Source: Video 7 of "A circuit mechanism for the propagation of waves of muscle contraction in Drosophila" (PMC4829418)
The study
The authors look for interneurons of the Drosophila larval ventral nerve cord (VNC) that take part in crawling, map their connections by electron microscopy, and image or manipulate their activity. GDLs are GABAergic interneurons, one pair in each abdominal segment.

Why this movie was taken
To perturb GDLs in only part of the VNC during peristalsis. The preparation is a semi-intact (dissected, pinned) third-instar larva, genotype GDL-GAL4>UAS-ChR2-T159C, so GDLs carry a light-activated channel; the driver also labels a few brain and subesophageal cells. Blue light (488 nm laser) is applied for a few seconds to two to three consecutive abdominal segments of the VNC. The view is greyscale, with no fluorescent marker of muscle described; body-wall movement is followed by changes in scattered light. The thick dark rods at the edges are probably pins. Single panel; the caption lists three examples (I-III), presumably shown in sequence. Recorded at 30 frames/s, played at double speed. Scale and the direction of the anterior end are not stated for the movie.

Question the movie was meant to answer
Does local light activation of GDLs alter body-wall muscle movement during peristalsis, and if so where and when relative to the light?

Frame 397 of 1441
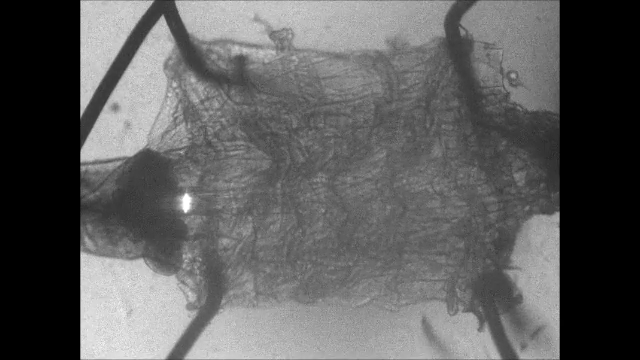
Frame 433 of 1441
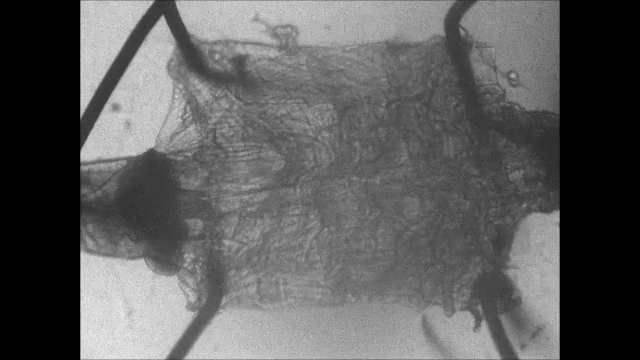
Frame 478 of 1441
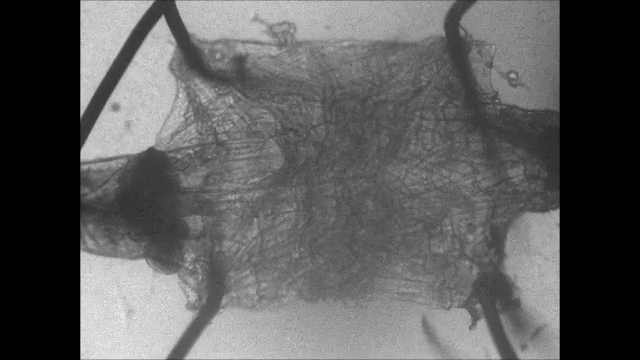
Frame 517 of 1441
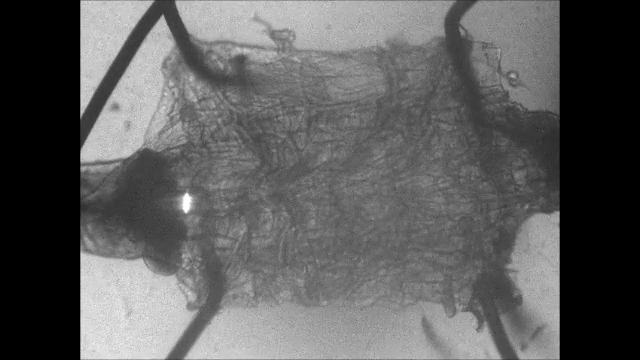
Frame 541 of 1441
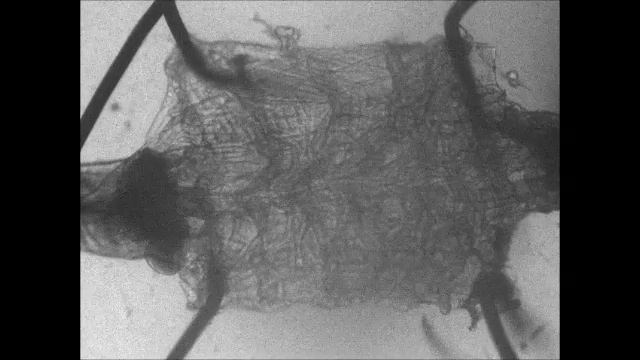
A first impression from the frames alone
Blocked waves end in two ways: muscles let go in example I but stay shortened in example II. Frames: in I, the band loosens nearly in place while light is on. In II, tissue behind the arrested front stays dense through the light and thins only once the band moves on. Inference: ending a segment's contraction may depend partly on activity being handed forward. Alternatively, the lit neuromeres may include the contracting segments in I (relaxation) but only those ahead in II (hold). The background offers no rule for which outcome occurs, and the preparations probably differ.

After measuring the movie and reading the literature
Two blocked crawling waves relaxed, one froze
When inhibitory neurons in part of a fly larva's nerve cord were switched on by light, two blocked crawling waves in one preparation relaxed mostly during the light, while one wave in a second preparation stayed contracted and almost motionless until the light went off and then carried on.

The decisive tests could not be run: no neuron was recorded, the lit neuromeres in example II are out of view, and hold and release come from different preparations. What follows is a description of three blocked waves, with the cause untested.

A larva crawls by passing a band of contraction from tail to head; each segment shortens, then relaxes as the next shortens. Here GDLs, inhibitory interneurons, are switched on by light in a few segments of the nerve cord while a band is travelling.

I followed pieces of body wall rather than brightness, which jumps with the laser. In example I, 2 of 2 long pulses end in release. The band lengthens from 0.59 and 0.60 of full length to 0.80 and 0.85 by light-off, 79% and 93% of its recovery, with half-times of 27 and 18 frames against 15 in two unlit waves. It is not simple loosening in place: relaxation moves forward through the band, and in the second pulse a weak front still creeps ahead.

In example II, 1 of 1, the band keeps its length (0.632 to 0.633) from 844 to 892. Rear strips that were relaxing stop part-way. Motion stops within 3 frames of the first lit frame and returns within 3 of light-off. Frames are not repeated. The freeze is not perfect: tissue ahead shortens slowly by about 6%, and the rear dips slightly. Long, mostly unlit holds also occur in I and III, though less still (range 5.5% or more against 0.7%).

Continued motor drive is the natural inference, because passive relaxation had been fast moments earlier, but a mechanical stalemate is not excluded. The likeliest cause of the contrast is overlap between lit and contracting segments in I (Fig 7F1). Against it, A4 still contracts under light in Fig 7F2. Animal, dose or timing could equally matter. The handing-forward idea fits II and fits I poorly; in pinned tissue, shortening in front also stretches the band behind. Example III helps little: 2 of 2 lit fronts passed the first stall point, but the light ended near where fronts in I died.

The paper reports disappearance (18/25) and resumption (4/25), plots the release, and proposes that ending one contraction is coupled to starting the next. I found no mention of the hold in the passages read. The nearest earlier work, silencing motor neurons, already showed waves restarting from the halted segment. What remains new is one measured, nearly frozen band.

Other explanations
(1) Ending a contraction requires handing activity forward, as the main rule (about 20%). For: in II after light-off the strips ahead shorten by 898-901 and the rear lengthens by 901-904, and the paper hypothesises this coupling. Against: in I pulse A 79% of recovery came while lit, with only weak advance; shortening ahead also stretches a pinned band mechanically, which gives the same order.

(2) Different animal, ChR2 level, light dose or onset timing (about 30%). For: hold and release come from different preparations. In III the same spot was on for some 70 frames and the front passed x=294, the stall point of pulse A, while lit in 2 of 2 pulses. Limit: light ended as the fronts were near 256 (pulse 1) and between 274 and 230 (pulse 2), about where those in I died (254, 210), so III does not show passage through the whole failure zone.

(3) Spontaneous pause coinciding with light in II (about 5%). For: mostly unlit holds occur in I and III. Against: motion stops within 3 frames of the first lit frame and restarts within 3 of light-off, and stillness is greater (0.7% against 5.5% or more).

(4) Artefact (below 3%): repeated frames excluded; lengths do not rest on brightness.

(5) Example I waves were just weak (about 5%). Against: both lit waves recover more slowly than both unlit waves, and Fig 7F2 shows A3 low after both pulses.

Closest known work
Nearest: PMC3247229 (opened), halorhodopsin in motor neurons. Same: focal light at the front stops the wave, which restarts at the halted segment after light-off; light elsewhere has no effect. With global light in dissected larvae restart falls from 80-90% at 1 s to about 18-28% at 5-10 s, so both outcomes are known. Differs: motor neurons silenced, not GDLs activated. Global silencing relaxes all segments and the wave still resumes; focal silencing had little effect on neighbours, which may already include a held segment (its figures were not viewable). Left as new: one measured case of contracting front and relaxing rear both stopping under local GDL activation.

PMC8134441 (opened): Canon neurons regulate relaxation in backward waves; no local block.

PMC4965782 (opened): CLI activation contracts and halts the larva; different cause.

PMC4829418 (source, opened): outcomes and hypothesis, not the hold.

PMC6572865, PMC4559423, PMC3616270: seen in search only, not opened.

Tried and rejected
Intensity kymographs gave light times but are biased by brightening, so material tracks were used. My first band for II included strips 2, 3, 5 and 7 outside the main band; repeating with strips 8-13 gave the same flatness. Repeated frames in II were rejected. My first statement that III crosses the zone where I failed was too wide and is narrowed. A 48-frame scan for unlit holds found them in I and III, against a unique hold. Locating lit neuromeres in II failed. Video 6 body area was dropped because brightness changed at light-on. Video 4 shows A27h-driven contractions. The later light in II was not counted, because the wave was already at its anterior end.

